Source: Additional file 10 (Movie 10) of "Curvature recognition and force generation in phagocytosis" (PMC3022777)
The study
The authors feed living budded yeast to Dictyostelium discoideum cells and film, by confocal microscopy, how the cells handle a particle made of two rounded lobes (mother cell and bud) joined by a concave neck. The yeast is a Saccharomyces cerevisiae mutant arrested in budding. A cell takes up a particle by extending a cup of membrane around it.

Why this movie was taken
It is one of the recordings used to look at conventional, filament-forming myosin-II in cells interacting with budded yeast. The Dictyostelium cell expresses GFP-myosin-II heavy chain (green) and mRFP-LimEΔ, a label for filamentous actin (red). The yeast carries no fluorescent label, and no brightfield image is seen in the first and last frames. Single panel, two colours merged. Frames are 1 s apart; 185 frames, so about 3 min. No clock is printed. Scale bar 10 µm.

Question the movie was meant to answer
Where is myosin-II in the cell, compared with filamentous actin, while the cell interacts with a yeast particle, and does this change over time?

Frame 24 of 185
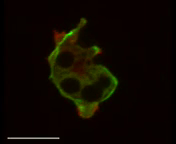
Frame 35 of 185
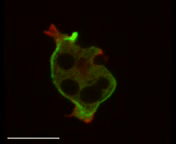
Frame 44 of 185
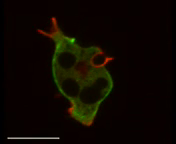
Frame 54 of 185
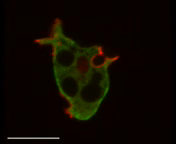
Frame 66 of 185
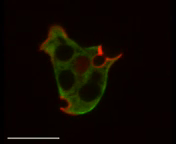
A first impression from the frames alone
An apparently ingested budded yeast keeps its concave neck inside the cell but carries no LimEΔ collar. The notes call the dark inclusions vacuoles or earlier meals. One of them is persistently bilobed: a larger and a smaller round lobe joined at a notch, recognisable from about frame 24 to the end as it turns within the cell. This looks like a budded yeast taken up before the movie began. If so, the cell provides an internal control. A similar concave neck wrapped by phagosome membrane shows neither a LimEΔ spot nor a myosin-II band, while the neck at the open cup is among the brightest LimEΔ structures in the cell for nearly a minute. Concave shape alone would then not recruit actin; an open, signalling plasma-membrane cup would also be needed. It would also show that this cell can complete uptake of such a particle.

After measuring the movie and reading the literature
Two-lobed body inside amoeba lacks actin collar
In one filmed amoeba, a two-lobed object inside the cell, probably a yeast swallowed earlier, shows no actin ring at its waist while another yeast held in an open cup does, a contrast the source paper already shows for an identified swallowed yeast.

A Dictyostelium cell meeting a budded yeast builds a dense actin collar at the concave neck. The first reader noticed that a second two-lobed object inside this cell has no collar, and proposed that it is a fully swallowed budded yeast, so that concavity alone does not recruit actin and an open cup is also needed.

What cannot be tested comes first. Movie 10 has no brightfield, wall stain, closure marker or z-stack, and the object's uptake was not filmed. Its identity and history are inferred, from one body in one cell.

The observation holds. The object is visible from about frame 8 to the end. Its lobes (radii 1.92 and 1.30 µm) stay 2.94±0.08 µm apart while the axis sweeps 79°, with a slight late drift to 3.10 µm. Other dark bodies move by microns relative to each other (CV 11-18% against 2.8%). A mother and bud fit best; two tightly packed yeasts are not excluded.

LimEΔ at the neck peaks at 0.83 and 1.07 of cytoplasm on the two sides, no higher than beside the convex lobes (1.10-1.25); myosin is equally flat. The open cup averages 6.7 in frames 95-156. A weak coat would be missed. The held lobe's convex membrane is coated too, so the contrast is whole phagosome against active cup. Myosin is not raised at the held neck either.

The contrast is already in the source paper, with identified yeast. In Movie 3 / Fig. 2b one swallowed yeast's neck falls to background by 212 s while another neck in the same cell stays bright to 456 s. Of four movies opened, three show fully taken-up yeasts ending with a bare neck (4 yeasts, 2 measured). Fig. 7a shows a similar unmarked body.

The stronger claim, that an open cup is required, is not supported. In Movie 6, a cortexillin-double-null cell, one yeast keeps its collar to frame 39 though apparently enclosed from about frame 28-30, and Fig. 7a labels a collar at completed uptake. Nor is an open cup enough: the held neck in Movie 10 loses its collar by about frame 158 before release, and the second Movie 3 neck does so as its cup resumes extension. Closure is judged in one plane throughout. Why this internal neck is bare is therefore untested: loss after uptake (as for yeast phagosomes in PMC2796722), loss before closure, or no collar at all.

Verdict: real, probably an ingested budded yeast (about 80%), phenomenon in the source paper, low interest. The useful test would film single necks from open cup to late phagosome in z-stacks with a closure marker.

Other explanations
1) Two separate yeasts touching in one tight phagosome (about 13%): spacing fixed to 0.08 µm through 79° argues against; the slight late drift to 3.10 µm is allowed by it; brightfield test cannot be run.
2) Fluid or fusing vacuoles (about 4%): lobe sizes nearly constant for about 170 s.
3) Thin, weak or out-of-plane collar (about 10%, can coexist with the best reading): an annulus should be cut on both sides of the neck, but a rise below about 1.3-1.5 of cytoplasm would be missed.
4) Open cup strictly required: spoken against by 1 S6 yeast (mutant) and 1 published panel (Fig. 7a right), closure judged in one plane.
5) This neck never had a collar: the paper says the left yeast of Fig. 2b was taken up without strong neck actin. Cannot be tested, uptake was not filmed.

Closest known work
Nearest, opened: PMC3022777 (source). Same cells, particle and LimEΔ; Fig. 2b / Movie 3 shows the same in-cell contrast with identified yeast. Differs: it does not comment on this body or state that an open cup is needed. Left as new: only that Movie 10 contains one further, unidentified example.
PMC2796722, opened in passages: a living-yeast phagosome in Dictyostelium has lost its LimEΔ coat by 37 s, then gains V-ATPase; actin returns near exocytosis. No neck question.
PMC5897098, abstract only: F-actin cuff at unsealed Candida phagosomes in macrophages; different cell and mechanism.
PMC3187904 (addendum): not in the open collection, not read.

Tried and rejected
Threshold segmentation tracked only 127 of 185 frames, replaced by two-circle fits. Notch discs overlapped the lumen, replaced by profiles. Frames 1-12 excluded from fits (bud dim or out of focus). 'Open cup is necessary' not kept (S6, Fig. 7a right). My own first wording, that actin loss is simply maturation after closure, is also not kept: collars are lost from open cups too. S5 viewed only; bleaching confounds it. Movie 3 and 6 neck positions were placed by hand.

